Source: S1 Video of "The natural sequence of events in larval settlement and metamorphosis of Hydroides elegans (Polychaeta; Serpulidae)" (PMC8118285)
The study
The authors put swimming larvae of the marine tube worm Hydroides elegans with different settlement cues (natural biofilms, a biofilm of one bacterial species, or a crude bacterial extract) and record the timing and order of settlement and metamorphosis events under the microscope.

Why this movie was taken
It is the biofilm example. A metamorphically competent larva (5-6 days after fertilization) was placed on a biofilm of the bacterium Pseudoalteromonas luteoviolacea (strain H1) grown on glass. This biofilm gives a clearer view than a natural one, which has a dense background of diatoms and cyanobacterial filaments. Transmitted light (bright-field, phase or interference contrast; which one is not stated), no fluorescent markers. Single view, edited with text cards, some giving time since exposure; larvae were generally followed for 30-60 min. Frame interval and scale not stated. Labels that may appear: FGC or FCG, food-groove cells; Muc, mucus; NP, neuropodia; PT, primary tube (very transparent).

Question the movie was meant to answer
What does a competent larva do on an inductive biofilm, and in what order do changes in its behaviour and body occur?

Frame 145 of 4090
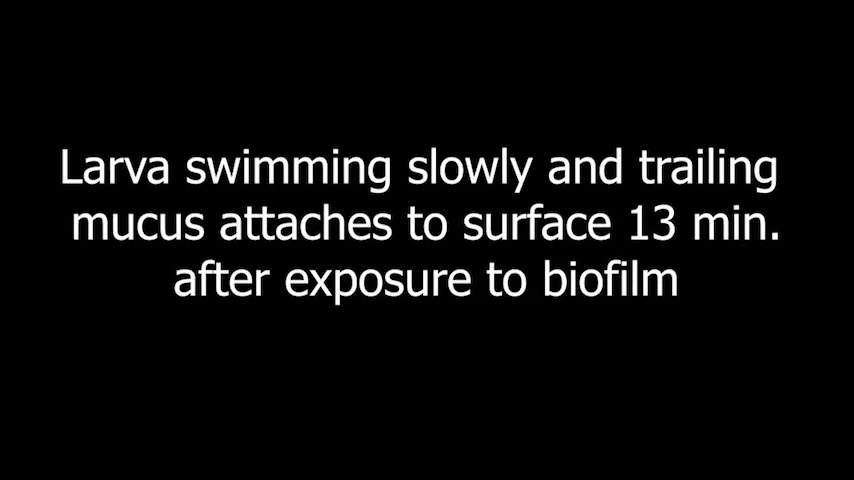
The system is a competent Hydroides elegans larva meeting a bacterial film that tells it where to settle. From other work, this larva swims and feeds with bands of cilia around its head region: the prototroch drives swimming and, with the opposing metatroch, passes food particles into the ciliated food groove between them, which leads to the mouth. Behind lie three segments bearing chaetae, already built before settlement, so competence means waiting for a cue rather than for much more growth. Pseudoalteromonas luteoviolacea can supply that cue; contractile, phage tail-like structures and other bacterial products have been implicated, though this movie cannot distinguish them. The normal outcome is a sedentary worm that loses its larval ciliary bands, secretes a tube and grows feeding tentacles.

The experiment asks in what order behaviour, adhesion, tube secretion and tissue loss occur. No animal is visible yet, but the authors' card states that the larva slows, trails mucus and attaches 13 min after exposure. If so, it has moved from open swimming to exploring the surface and is about to commit. The mucus probably tethers it to the film, keeping it in contact while it slows, before any firmer attachment.

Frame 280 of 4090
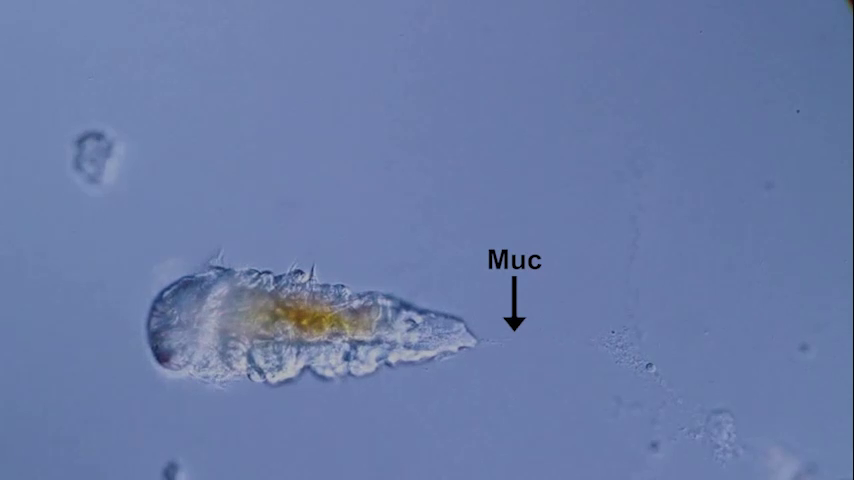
The larva is now tethered to, or at least trailing, a mucus thread from its posterior tip, the first visible sign of the change from swimmer to settler. The authors mark this nearly transparent strand just behind the tapered hind end, and a broken line of particles farther back probably shows debris caught on its continuation. Posterior gland cells are the likely source. A sticky thread leaving the trailing end would let the larva keep testing the film head-first while adding drag and a loose anchor, though one still view cannot show whether it is under tension.

The body is still larval in plan: the head is a broad, rounded dome with a dark spot, probably a larval eye, and short chaetae project from the segmented trunk. Pigmented gut contents, probably algal food, suggest it was feeding recently. No primary tube or ciliary loss can be seen, so mucus secretion appears to come before any obvious remodelling of tissue.

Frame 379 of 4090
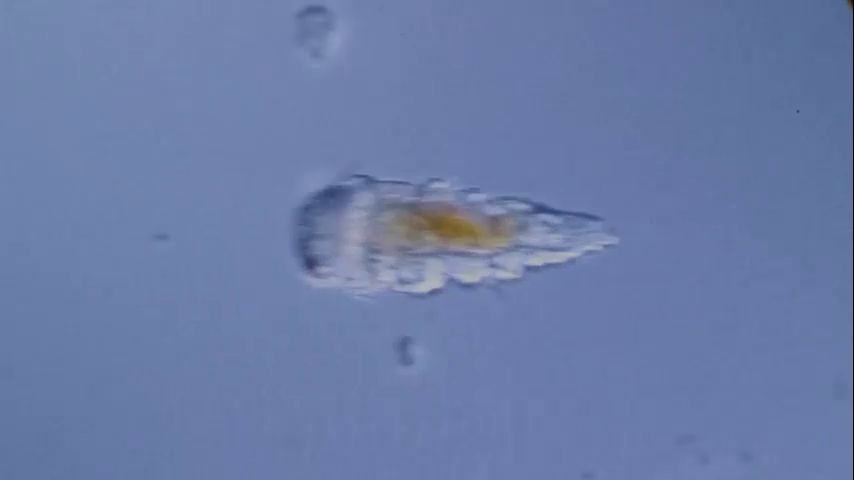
The larva is now moving slowly head-first along the film, paying out mucus behind it. Measured against debris on the film, it gains roughly a quarter of a body length and drifts a little sideways, slowing in the second half of the interval; the large final displacement is the field being moved, not a swim. The authors' card calls this slow swimming, and the view cannot tell cilia-driven gliding just above the film from creeping on it. The gap between its tail and the particle-laden trail widens while that trail stays put, so the larva is not towing the debris. This favours a strand stuck to the film and lengthened by new secretion or stretching, over a free thread adding drag. It is not yet holding the animal fast.

The forward push probably comes from cilia on the head and trunk, working close to the surface. A chaetal bundle stands out intermittently, which may reflect parapodial movement or just focus. The head dome, segmented trunk and gut contents keep their larval form, so surface exploration continues without visible metamorphosis.

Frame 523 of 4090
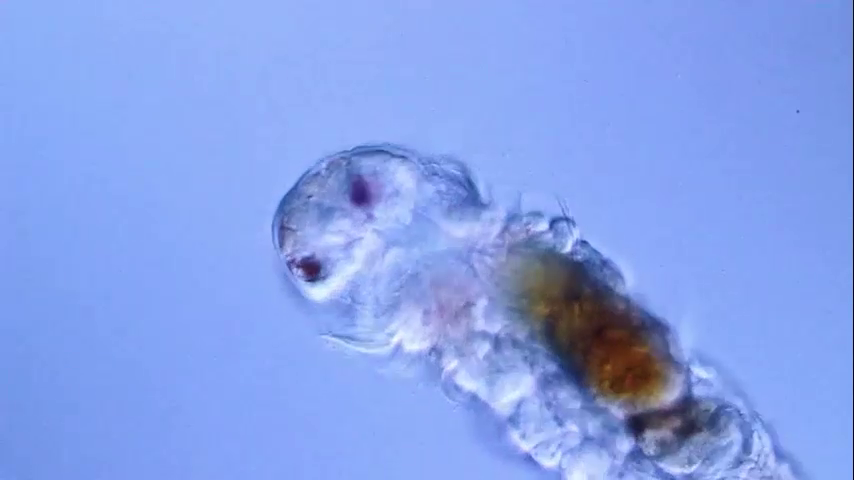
The larva has gone from creeping to holding station: by the authors' card it stops swimming and attaches 14 min after exposure, so the 13 min I gave for attachment probably marks the earlier mucus tethering. That puts only about a minute between the two steps, fast enough for nerve-controlled behaviour and release of stored secretion rather than new tissue growth. The attachment itself cannot be checked here, because the hind end is out of view.

The larger body reflects higher magnification, not growth. The animal is still larval: long cilia, probably prototroch, flank the broad base of the head dome, and short chaetae project from the trunk. Two pigmented eyes now support the earlier reading of the dark spot. Food packs the midgut, which ends at a constriction ahead of a smaller dark mass, probably in the intestine. No collar, tentacle buds or tube are discernible, so attachment appears to precede obvious remodelling.

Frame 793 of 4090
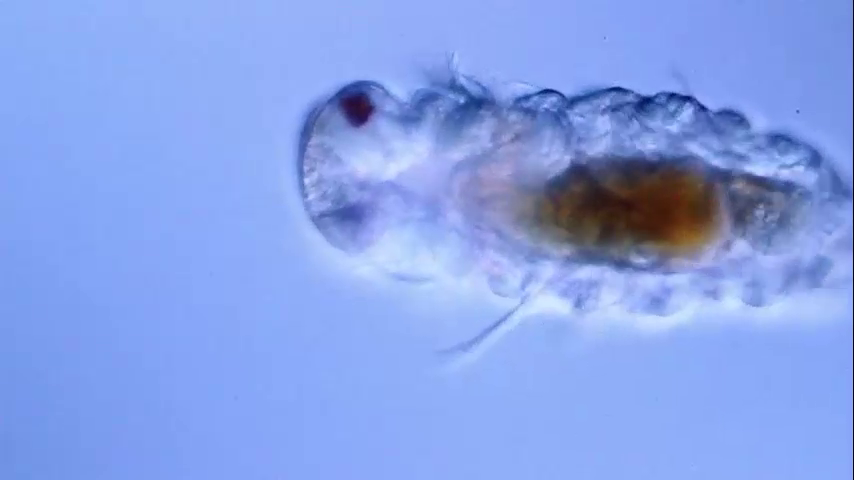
The larva, now recorded as attached, is bending and rolling vigorously, so settlement has not stilled its muscles. Almost no debris lies on the film in view, so whether it still travels cannot be judged; the tail swings freely at times, which places no obvious anchor there. The eyes swing in and out of view and the food-filled midgut shifts from mid-body to one edge and back, as expected if the animal turns about its long axis. The trunk also arches strongly, straightens and lies nearly straight again, reversible postures that probably come from unequal contraction of longitudinal muscles rather than permanent reshaping. Rolling could help wrap mucus or early tube material around the trunk, but no tube wall is discernible, and a bright edge along the arched body could simply be refraction.

A long bundle, probably chaetae, now slants forward from the front of the trunk, perhaps bracing the animal. Long, curved cilia still sweep out from both sides of the head base when it faces the right way, and the food-packed midgut remains separated from the hindgut, so this is still behaviour in a larval body. My "holding station" was too static.

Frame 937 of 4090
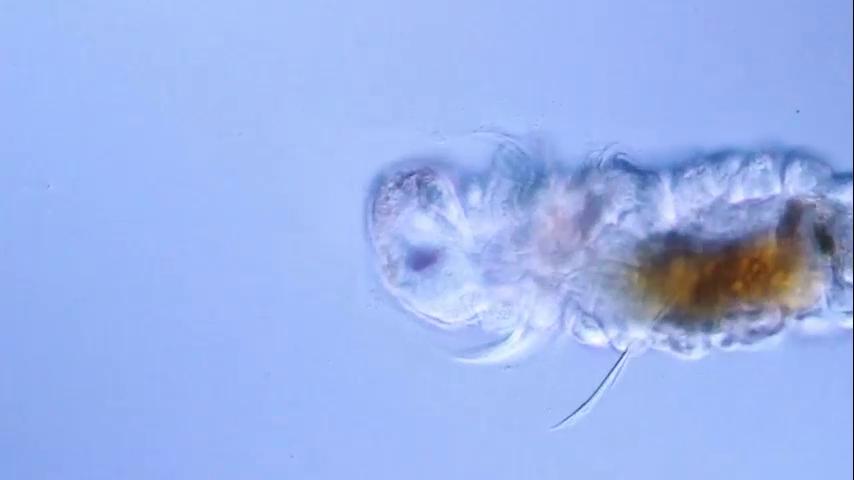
The larva has now passed from attaching to housing itself: the authors' card says it has secreted a primary tube by 15 min 30 s, no more than about 90 s after attachment. That speed favours release of material already stored in gland cells, probably in the trunk epidermis, over fresh synthesis. The tube would turn a small adhesive contact into a sheath the worm can grip and move within. Its wall is not discernible here, as expected for a very transparent secretion. The forward bundle still splays well clear of the trunk, so any tube probably starts farther back or is too soft to confine it; its shaft can now be traced into the body wall, supporting chaetae rather than cilia.

The head has not visibly remodelled: long, curved cilia, probably prototroch, still flank its base, and the midgut remains packed with food. Only one eye is distinct, probably because the animal has rolled. Secretion therefore precedes obvious loss of larval tissue.

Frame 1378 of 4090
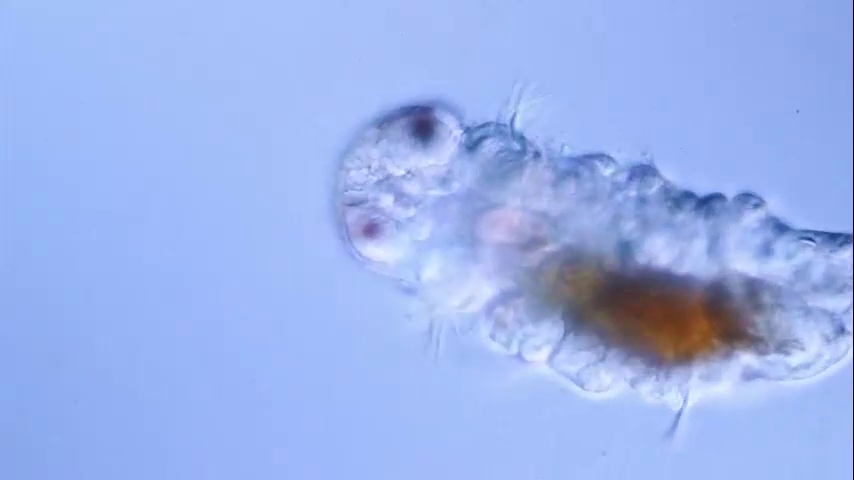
The attached larva keeps turning and bending while the new primary tube forms. The authors' PT label marks a thin, transparent edge arching from the side of the head base, so secretion may reach farther forward than I suggested. That edge shifts and folds as the head rolls, and at one point fans into fine hairs beside the label, so part of it is probably long prototroch cilia laid back along the neck, perhaps pressed there by the new wall. No fixed line can be followed as a sheath along the trunk. Continued turning, with one eye then both coming into view and the midgut moving from one side of the trunk to the other, probably spreads soft secretion around the body. Chaetae still protrude at the end, consistent with a pliable or incomplete wall.

The trunk outline becomes scalloped at times, probably as muscle shortening folds the body wall, although bulging epidermal gland cells could contribute. By the end, fine ciliary tufts splay out on both sides of the head base, the head remains a dome and the midgut is still full. Tube building is therefore under way without visible loss of larval organs.

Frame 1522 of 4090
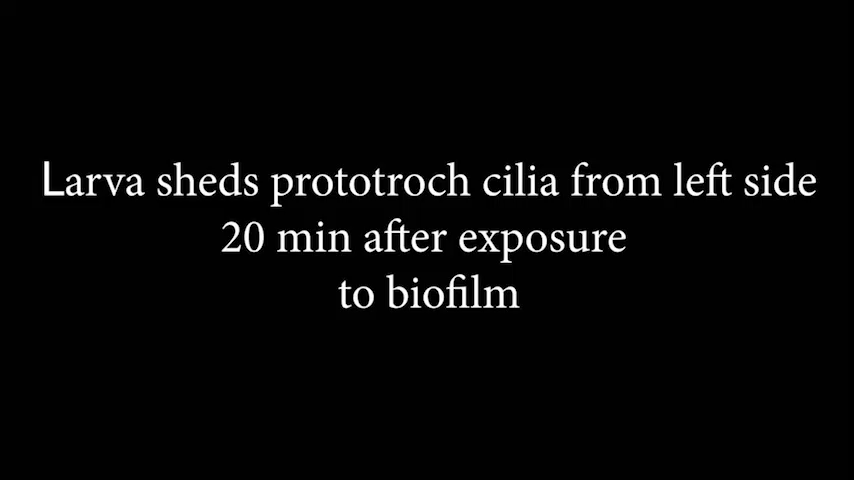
The larva now begins to dismantle its swimming apparatus: the authors' card reports prototroch cilia shed from the left side 20 min after exposure, though no animal is in view to confirm it. This is the first reported loss of a larval organ, 6 min after attachment and 4.5 min after the tube was recorded as present. Fine tufts still stood on both sides of the head base when the larva was last seen, which fits this order. Giving up propulsion only once anchored and partly housed makes sense, because the step is probably hard to reverse. In other work, intact biofilms likewise make larvae of this species attach and secrete a tube before losing cilia, whereas extracted phage tail-like arrays reverse that order [PMC11271524].

Such speed favours release of ready-made structures. In other work on this species, blocking transcription or translation still lets metamorphosis run until the feeding tentacles form. The cilia could break off at their bases, or leave with their parent cells; the card does not distinguish these. Loss from one side suggests that groups of prototroch cells let go separately rather than the whole band at once.

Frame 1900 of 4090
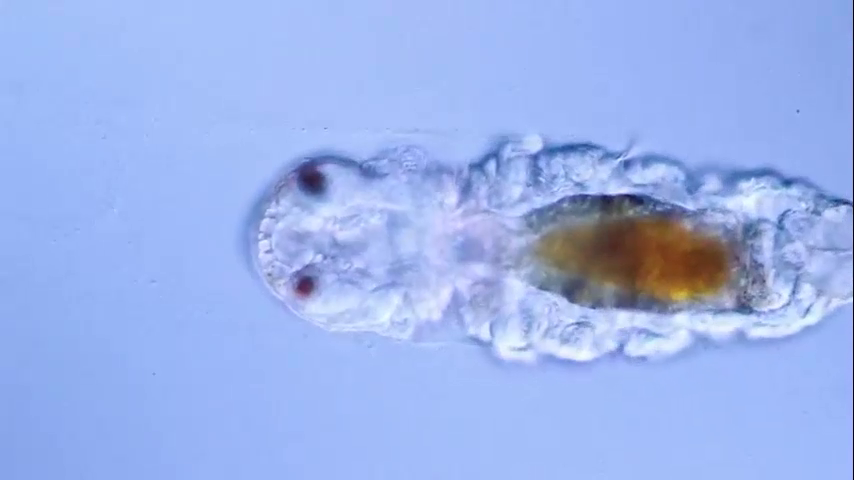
The larva now lives in a tube with visible walls and slides back and forth inside it. Two faint, straight, particle-dotted lines flank the body and run on ahead of the head; they stay put while head and gut travel together by up to about a third of a body length, withdrawing and pushing forward several times. The authors' PT label sits on one of these lines, so the sheath is firm enough to keep its place and extends beyond the animal. Holding the head back and then running it forward would let muscles and skin glands line or lengthen the tube, though the movement could also be exploration.

Long cilia survive on at least one side of the head base. They lie folded under the wall, then unroll as the worm turns into a soft, curved bundle that reaches the tube line; such bending fits cilia better than stiff chaetae. Later they appear as a tangled curl, and by the end only a grainy clump marks the spot, while other stretches of the base are already smooth. This fits shedding from one side first, with the rest perhaps loosening, but I cannot see a release, and rolling makes left and right uncertain. Chaetae persist and the midgut stays full, so loss is so far confined to the head's ciliary apparatus.

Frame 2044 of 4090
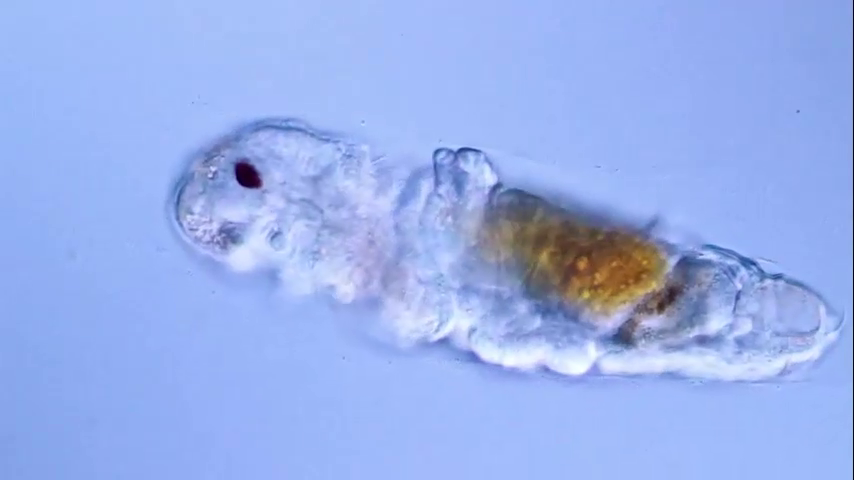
The larva has now lost its swimming organ: the authors' card reports all prototroch cilia shed by 25 min after exposure, 5 min after the left-side loss and 11 min after attachment. In the frame that follows, the head passes into the trunk without the flare or long tufts it had as a swimmer, which fits the card. Staggered loss over minutes suggests that groups of prototroch cells respond to a shared signal but let go at different times. It probably can no longer swim off, so settlement is effectively committed.

The larva has rolled to a roughly side-on view, with one eye distinct. A clear, lobed fold projects from the front of the trunk; it could be the developing collar, which in adults shapes the tube rim, or a parapodial lobe seen in profile. Lumpy tissue persists along one side of the head and neck, possibly food-groove cells, so loss of the swimming cilia need not mean the feeding apparatus has gone. The midgut remains full.

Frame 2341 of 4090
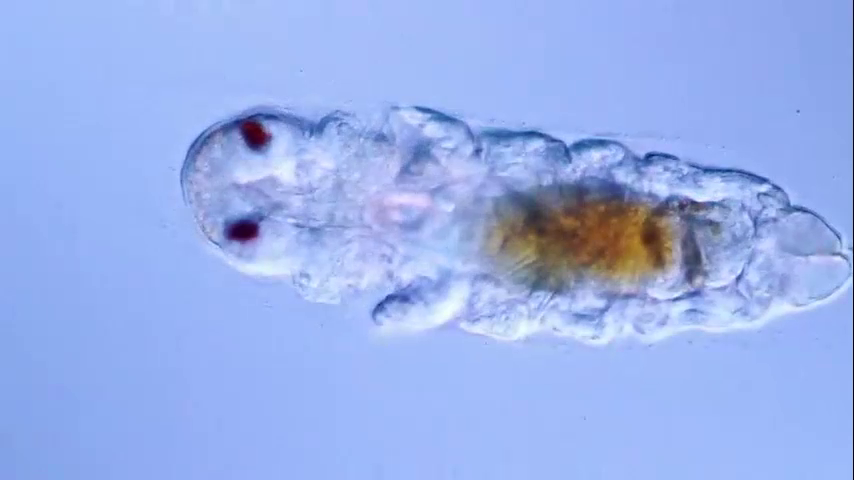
The larva has shed its swimming cilia but is still turning inside its new tube. It rolls from side view until both eyes face us, ending on a symmetrical view that tests the earlier readings. Neither side of the head base carries long tufts or a flare, which supports loss of the prototroch on both sides. Irregular tissue still borders the head behind the eyes, so some of the food-groove apparatus may persist.

As the trunk turns, the lobed fold can be followed around its front as a transparent cuff with a rounded free edge, and it ends as a clear flap slanting outward on one side with a broader fold opposite. A continuous cuff at one level is more likely the collar lifting away from the body than a pair of parapodial lobes. Chaetae appear beside the trunk during the roll.

The gut looks unchanged: food fills the midgut, still constricted ahead of the hindgut. The tail tip resolves into two clear compartments either side of a midline, perhaps pygidial gland tissue and a possible source of the mucus. No tentacle buds are distinct.

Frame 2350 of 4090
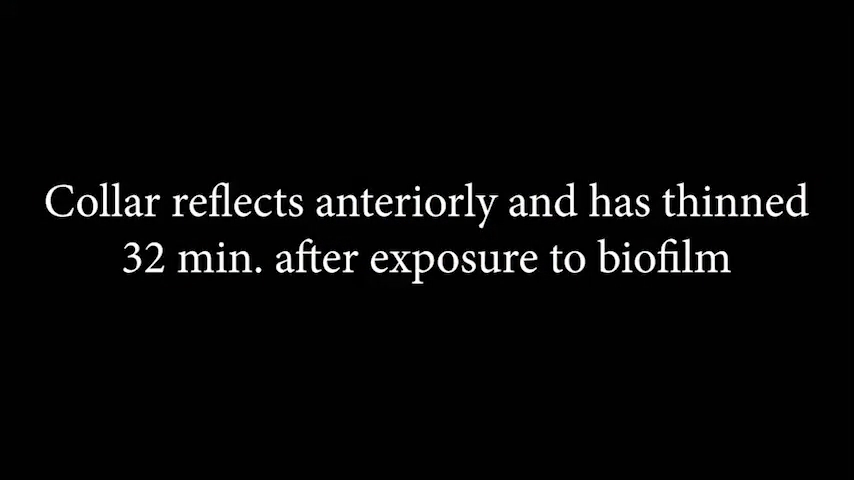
The larva is now repositioning tissue it will use as an adult: the authors' card reports that the collar has turned forward and thinned by 32 min after exposure, 7 min after the last prototroch cilia were shed. No animal is in view, but the flap seen just before already pointed its free edge toward the head, which favours collar over parapodial lobe. I called the collar "developing"; it is more likely a fold built in the larva and now being unfolded.

A change this quick probably depends on muscle or body-fluid pressure swinging the fold forward, while its cells flatten or empty stored secretion; cell division would be too slow. The card does not separate these. In adult serpulids the collar folds over the tube rim and moulds new calcareous tube, so turning it forward probably readies the worm to extend its tube beyond the primary sheath. Loss of swimming tissue thus precedes the full deployment of this adult structure.

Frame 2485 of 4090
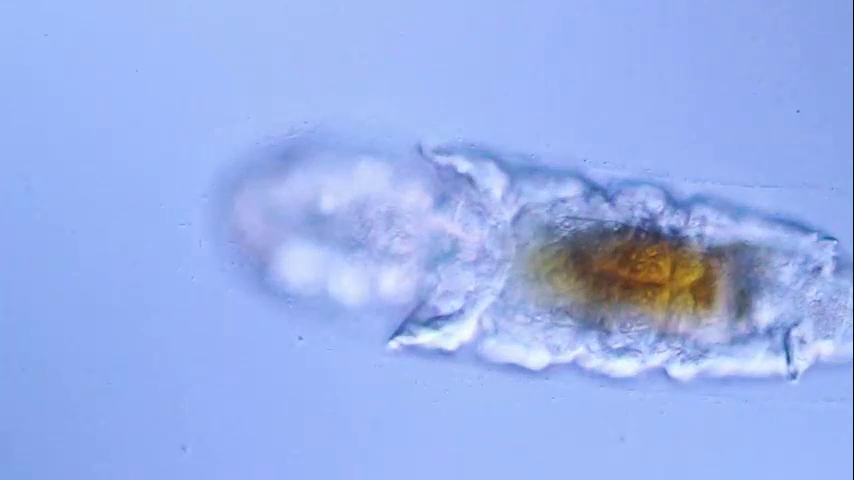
The worm now carries its collar as a forward-facing cuff around the junction of head and trunk, the first direct view of what the 32 min card reports. On both sides of the front trunk a fold tapers to a thin free edge pointing toward the head. The matched pair settles the flap as collar rather than parapodial lobe. The swing itself was not filmed, so muscle or fluid pressure remains a guess.

Faint straight lines run beside the trunk, separated from the body wall by a clear gap. They are probably the primary tube, now a sheath roomy enough for the worm to move within. The trunk edge is scalloped, consistent with contracted body wall or bulging gland cells, and no chaetae splay widely beyond it.

The midgut is still packed with food, so adult housing structures are being deployed before the gut visibly changes. The head is out of focus; its pale lobes cannot be read as tentacle buds.

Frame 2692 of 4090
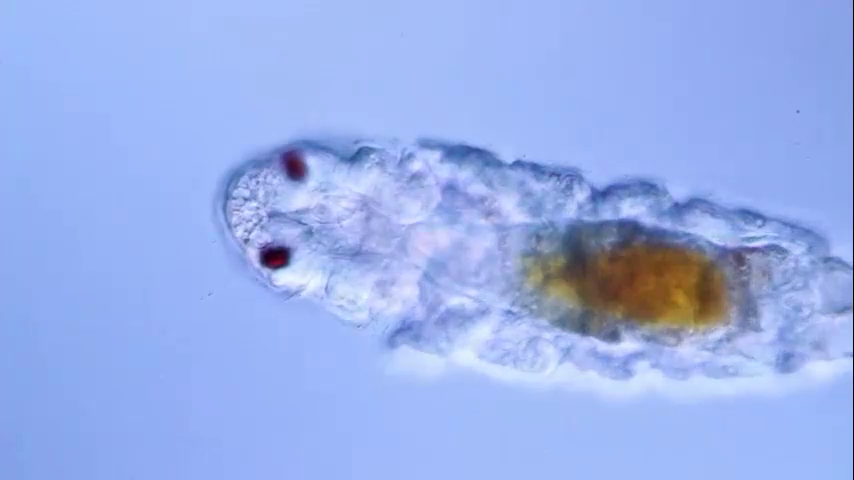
The worm has gone quiet in its tube: head, collar and midgut keep almost the same positions, in contrast to the earlier rolling. Spreading of tube secretion may have eased, or this may only be a pause. The apparent changes come mainly from refocusing through a nearly still animal.

That sweep shows the collar in depth. Its paired folds persist through several levels, with a rounded, thicker rim at one of them, so it is a fleshy fold around the front of the trunk and not thin throughout, as I implied.

The head tapers toward two well-separated eyes, with a granular patch between them that is probably epidermal or gland cells. The pale lobes resolve into irregular mounds along the sides of the head, perhaps persisting food-groove cells or early branchial tissue; no separate tentacle buds are visible. Fine hair-like lines beside one eye could be remaining feeding cilia, so prototroch loss need not have cleared all ciliated tissue. The midgut remains full.

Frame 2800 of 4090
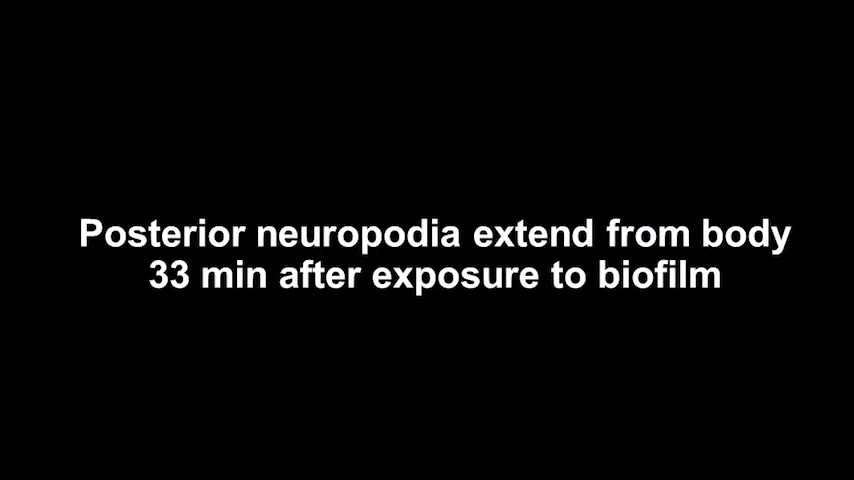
The worm is now reported to be pushing out the body lobes that should let it grip its new home: the card puts extension of the posterior neuropodia, the ventral parapodial lobes, at 33 min, 1 min after the collar turned forward. No animal is in view with the card, and I saw no lobe protrude beforehand. A step this quick probably uses muscle or coelomic fluid pressure to evert lobes already built. In adult serpulids, thoracic neuropodia carry hooked uncini that hold the tube wall, so extension probably adds a mechanical grip to the earlier glue.

Just before, the worm lay almost still, the changes again coming from refocusing. The PT labels point to both sides of the mid-trunk, and on one side a smooth edge bridges the scallops of the body wall. The tube therefore fits closely here, so "roomy" was too strong. Fine chaetae lie along the trunk over the midgut, which remains full.

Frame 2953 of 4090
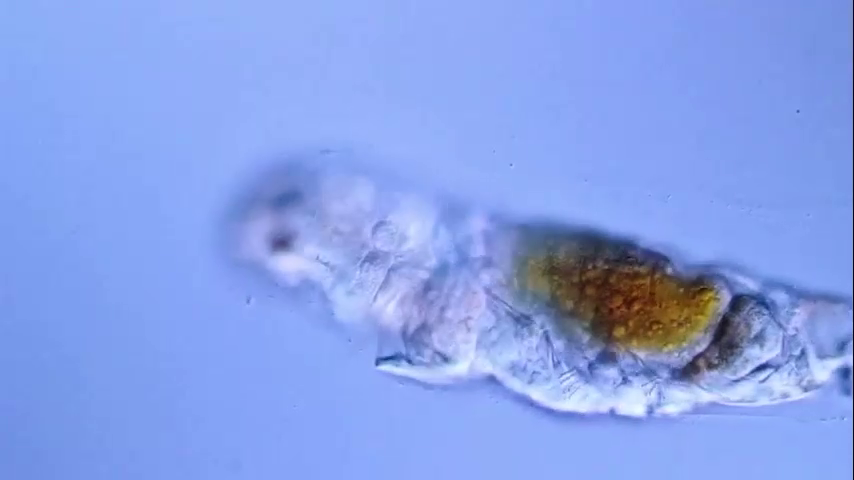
The worm now shows what the 33 min card describes. At the hind end of its trunk, just where the body narrows, a low, smooth-edged fold of body wall runs tailward beside the tail, a likely posterior neuropodium seen nearly edge-on. It reaches backward rather than straight out from the body. The protrusion itself was not filmed, so eversion by muscle or fluid pressure remains a guess.

Farther forward the trunk bulges beside the rear midgut, probably because the body is shortened and bent. Short, closely spaced rods stand in separate groups just inside that edge, with longer, slanting ones nearer the gut; these are probably chaetae and their shafts, and any hooked uncini among them cannot be resolved. A fainter, particle-dotted line lies outside the fold with a narrow gap between, probably the primary tube wall. The fold is therefore placed to press on the wall, though contact is not seen.

The worm has rolled since the last view, so its stillness was only a pause. The collar still projects as a sharp-edged flap at the front of the trunk, and the midgut remains packed, so no gut remodelling is visible.

